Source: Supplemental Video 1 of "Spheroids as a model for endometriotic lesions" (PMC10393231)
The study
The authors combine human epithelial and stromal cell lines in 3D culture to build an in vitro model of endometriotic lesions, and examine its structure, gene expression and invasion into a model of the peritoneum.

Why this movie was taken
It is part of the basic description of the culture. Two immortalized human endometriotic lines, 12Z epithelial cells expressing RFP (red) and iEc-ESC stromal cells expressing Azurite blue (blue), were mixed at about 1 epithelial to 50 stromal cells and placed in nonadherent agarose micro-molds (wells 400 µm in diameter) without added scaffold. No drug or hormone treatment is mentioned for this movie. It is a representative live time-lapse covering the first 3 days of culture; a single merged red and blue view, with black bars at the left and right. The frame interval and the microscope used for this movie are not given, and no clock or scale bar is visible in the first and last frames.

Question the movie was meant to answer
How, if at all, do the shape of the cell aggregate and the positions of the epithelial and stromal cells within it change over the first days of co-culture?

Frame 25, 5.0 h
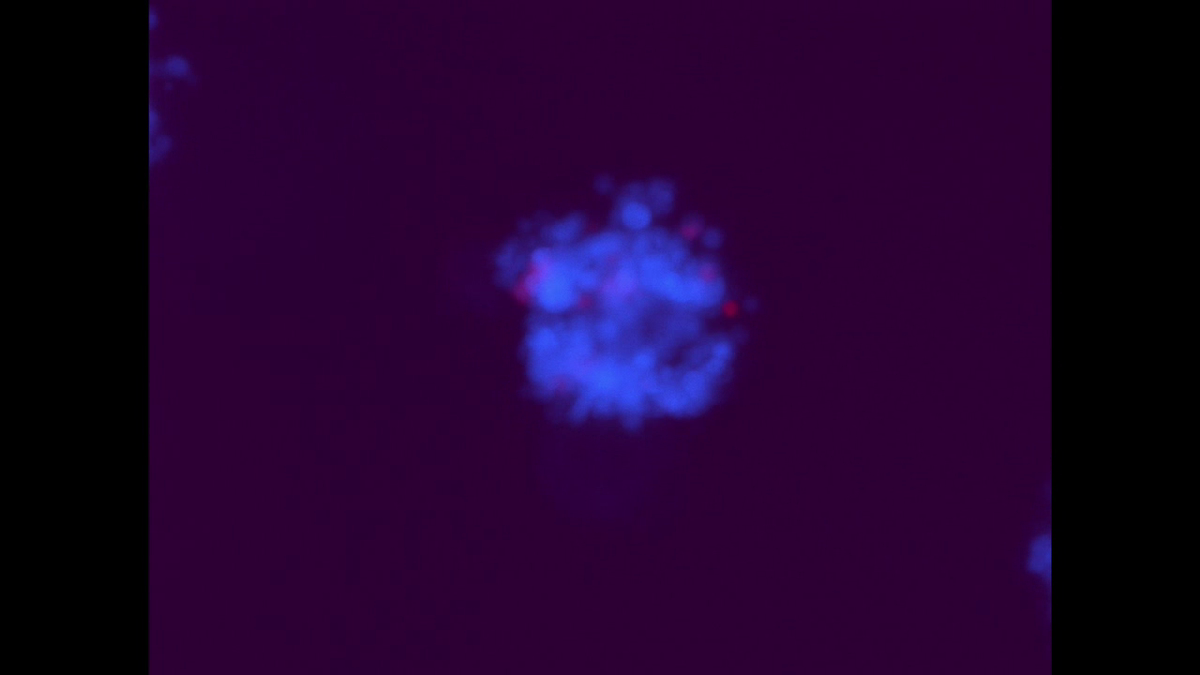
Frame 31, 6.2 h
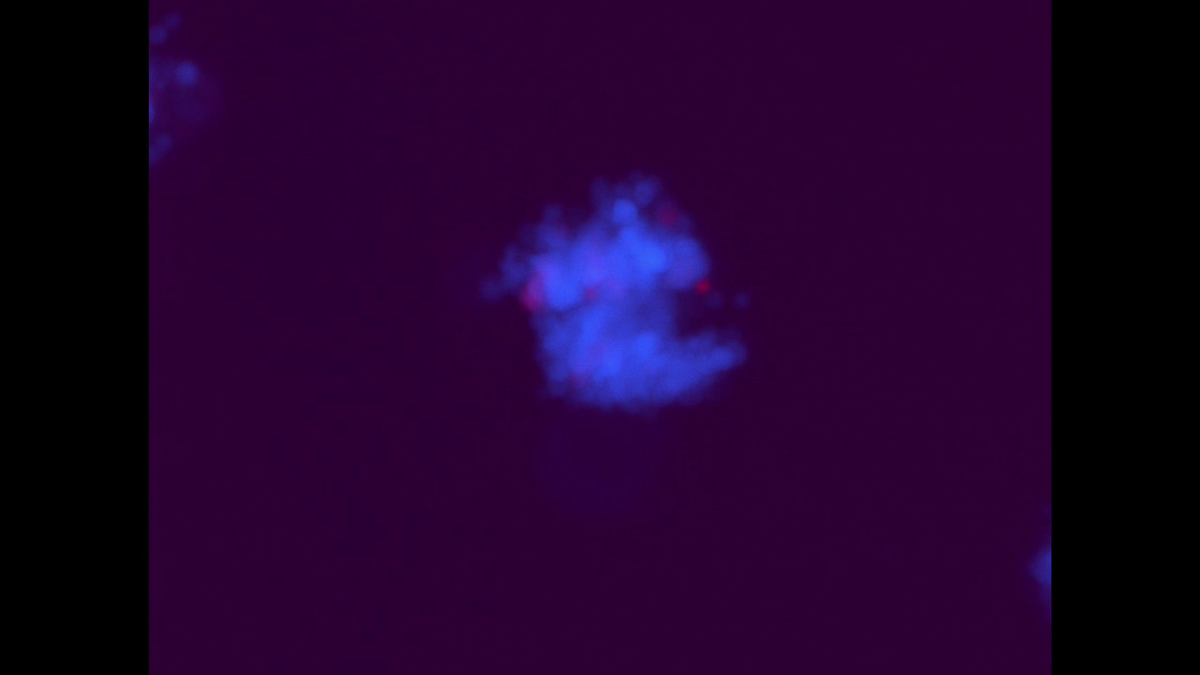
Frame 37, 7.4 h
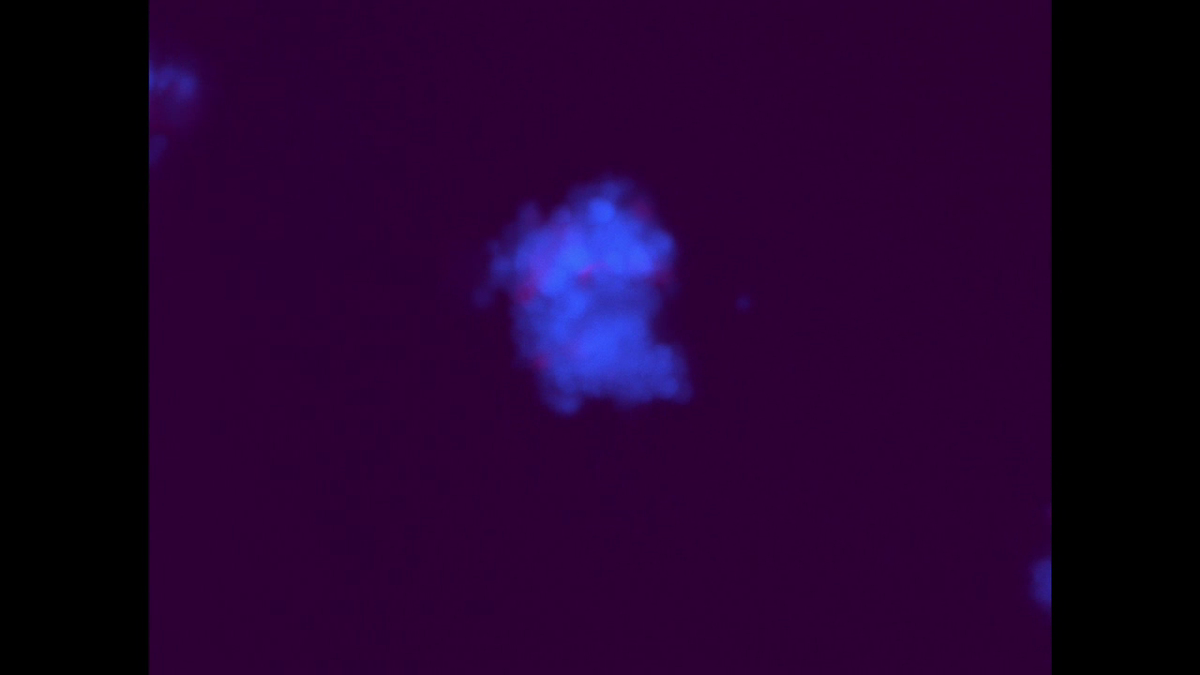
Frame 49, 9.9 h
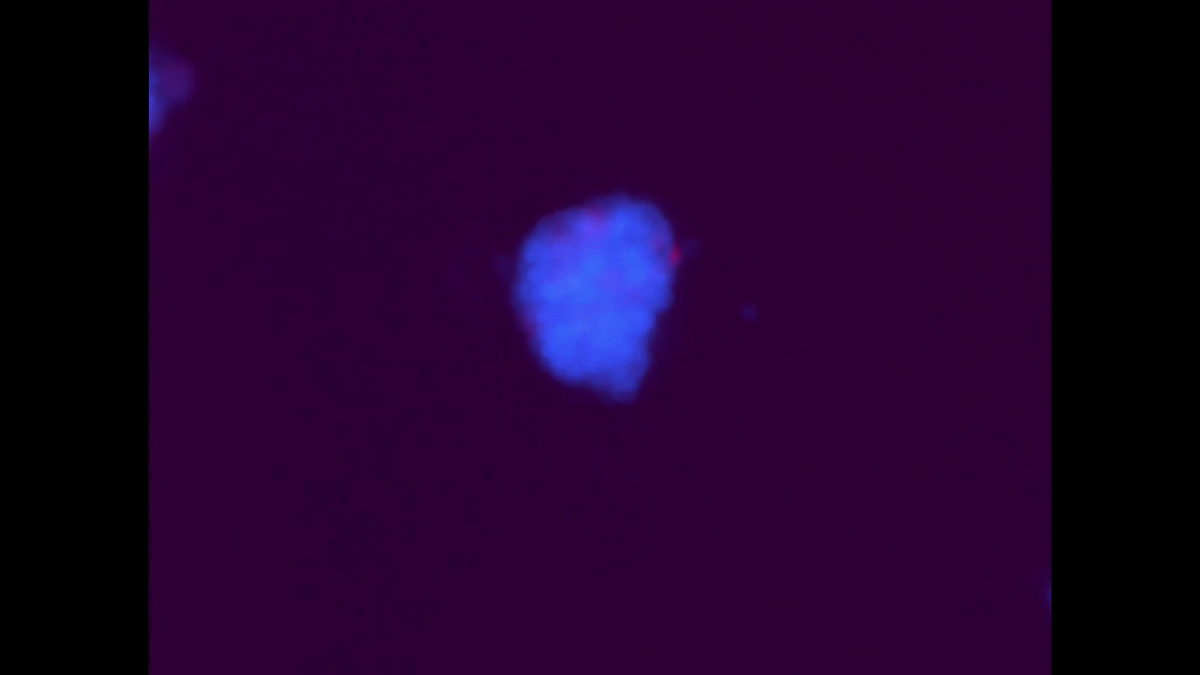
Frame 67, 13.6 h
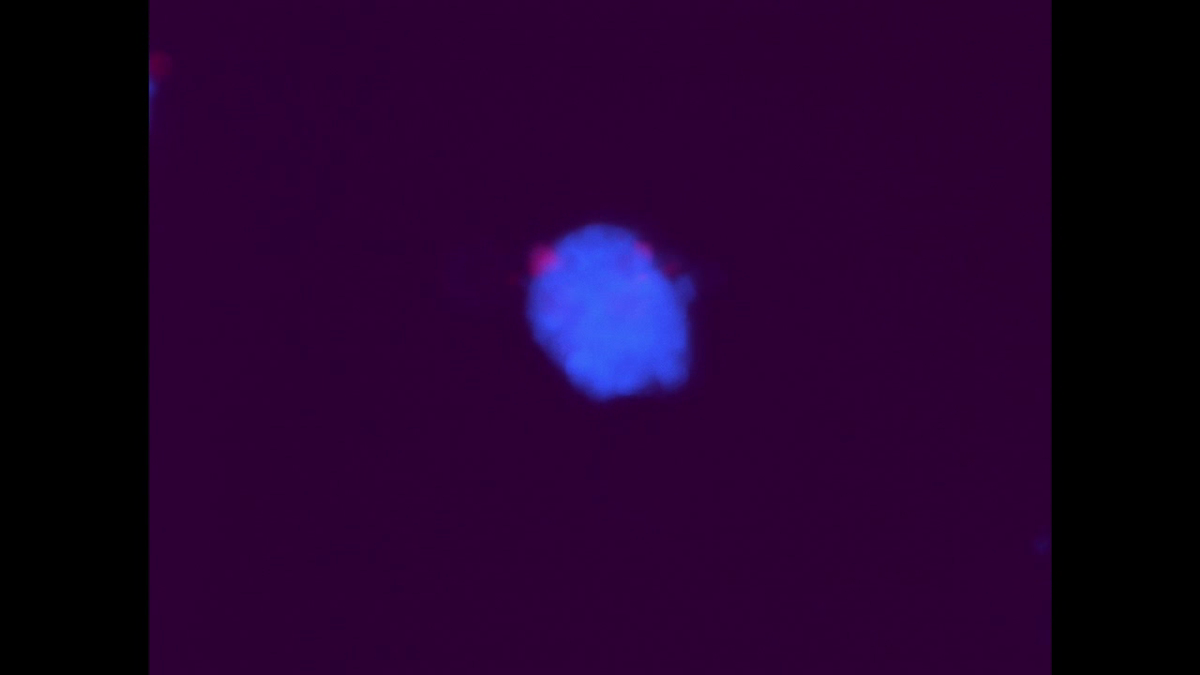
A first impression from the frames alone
Most distinct epithelial foci fade during compaction, then clustered epithelial cells appear at the rim. At 3.9-6.2 h many RFP-positive foci are visible, over the middle and at the edge. At 9.9 h only a strong right-rim focus, a signal near the top and faint traces remain. By 13.6 h RFP-positive groups bulge from the margin. One possible history is transient burial by contracting stroma followed by emergence, with epithelial cells joining each other. That differs from cells simply staying outside throughout. The frames do not follow any single cell through burial and return. Brighter, denser stroma may hide RFP, and rotation may return cells to profile.

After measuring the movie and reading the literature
Epithelial cells blur, then one cluster reaches rim
As a loose pile of endometriosis stromal cells shrinks into a ball, its few red epithelial cells look blurred for a few hours and then one cluster stands out at the edge, but a single flat view cannot tell whether that cluster was really buried and came back or simply turned out of and back into focus.

First, the limits. One aggregate was measured, in one projection, at 1.24 h steps. Depth cannot be measured and no other movie covers compaction, so the burial idea cannot be settled here.

What is seen is clear. A loose pile with 8-13 red epithelial foci contracts to half its projected area by frame 67. The foci lose sharpness, to about a third at frame 49, and then regain it as a bright cluster bulges from the margin. The first reader described this correctly.

Part of it looks optical. Total red has no matching minimum at frames 37-49, although it scatters between images and is higher, for unknown reasons, before frame 25. Modest blurring halves sharp red. In a neighbouring aggregate a broad red ring becomes a sharp spot, as a cell coming into focus would. Of two foci followed tentatively, the right-hand one blurs and returns while staying by the outline.

Blur is not the whole story. The share of red in the outer part of the profile starts bulk-like (0.18-0.20, frames 1-13), rises to 0.25-0.31, dips to 0.16 at frame 43, and climbs to 0.57 by frame 97 while the blue share stays near 0.19. Simulated blur changes it by at most 0.04. So red does shift outward in projection. This rests largely on a single cluster: with that cluster masked the share stays at 0.17-0.26 until frame 85 and then reaches 0.31-0.41. That cluster is the second followed focus. It was already a cluster at frames 25-31, appears to move about 30 px inside the outline, and then bulges outside. Brief covering by stroma and a tilt of the deforming body would both look like this. Registration is poor until frame 55; after it, red and stroma turn together.

The stroma does not resharpen when red does, which excludes a whole-field refocus as the only cause. Cell loss and regrowth within 2.5 h is improbable (inference).

The paper's legend already tells viewers to note migration of epithelial cells to the periphery, and Figure 1 and Supplemental Figure 1 show the endpoint. It does not describe the early fading. The nearest outside paper, PMC9076321, reports epithelial cancer cells sorting around a fibroblast core. In another setup 12Z cells stayed mixed with stroma.

Verdict: the change in appearance is real; outward sorting is in the source; burial and return is possible for 1 of 2 followed foci and unproven.

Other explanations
(1) Real shallow burial and re-emergence: about 27%. For: 1 of 2 followed foci moves in and out in projection; the whole-aggregate rim share dips from 0.25 to 0.16 (frames 25-31 to 43), not reproduced by blur. Against: the dip rests mainly on that cluster; with it masked the share is 0.23, 0.17, 0.21, 0.19, 0.21 at frames 25-49. A tilt that moves a surface cell over the face would look the same. (2) Plain sorting from a mixed start, no burial phase: overlaps the best reading; red rim share is already bulk-like at frames 1-13 (0.18-0.20), so no outside-first state is shown for the population. (3) Cells staying outside throughout: fits 1 of 2 foci, not the population. (4) Loss and regrowth: under 3%. (5) Bleaching or display change: under 3% for the dip; background steady, the only display jump is at frame 258, but the unexplained fall in total red before frame 25 is noted. (6) Blue masking: contributes in the merge only; the dip is in the red channel alone. (7) Clustering caused by burial: not supported; the left cluster is there at frames 25-31.

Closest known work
PMC10393231 (opened): same movie and outward move; no fading. PMC9076321 (opened, passages) is the nearest outside paper: epithelial HCC827 cells self-sort to the edge around a fibroblast core, mesenchymal-like ones go inside; different cells, and no burial-and-return in the passages read. PMC10520685 (opened, passages): neurons sort outside a glial core by day 1. PMC13684131 (opened, passages): fibroblast core with epithelial-like tumours, mixing with mesenchymal-like ones. PMC7892880 (opened, passages): 12Z with St-T1b at 1:1 in hanging drops stays mixed on day 4. PMC13396704 (opened, passages): sequential coating. PMC11368818, PMC7647397: search result only. Left as new: at most one unproven inward-outward excursion of one cluster.

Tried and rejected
Bleaching or rescaling in frames 19-67. Whole-field defocus as sole cause. Blur as the cause of the radial shift: rejected by simulation. 'Total red constant to a few percent': withdrawn, because the fixed-box repeat scatters far more. Neighbour sums in a check fell on the black bar; redone in checks. Registration before frame 55 is weak (blue correlation 0.42-0.61, red 0.18-0.39), so no single-cell burial track was accepted.

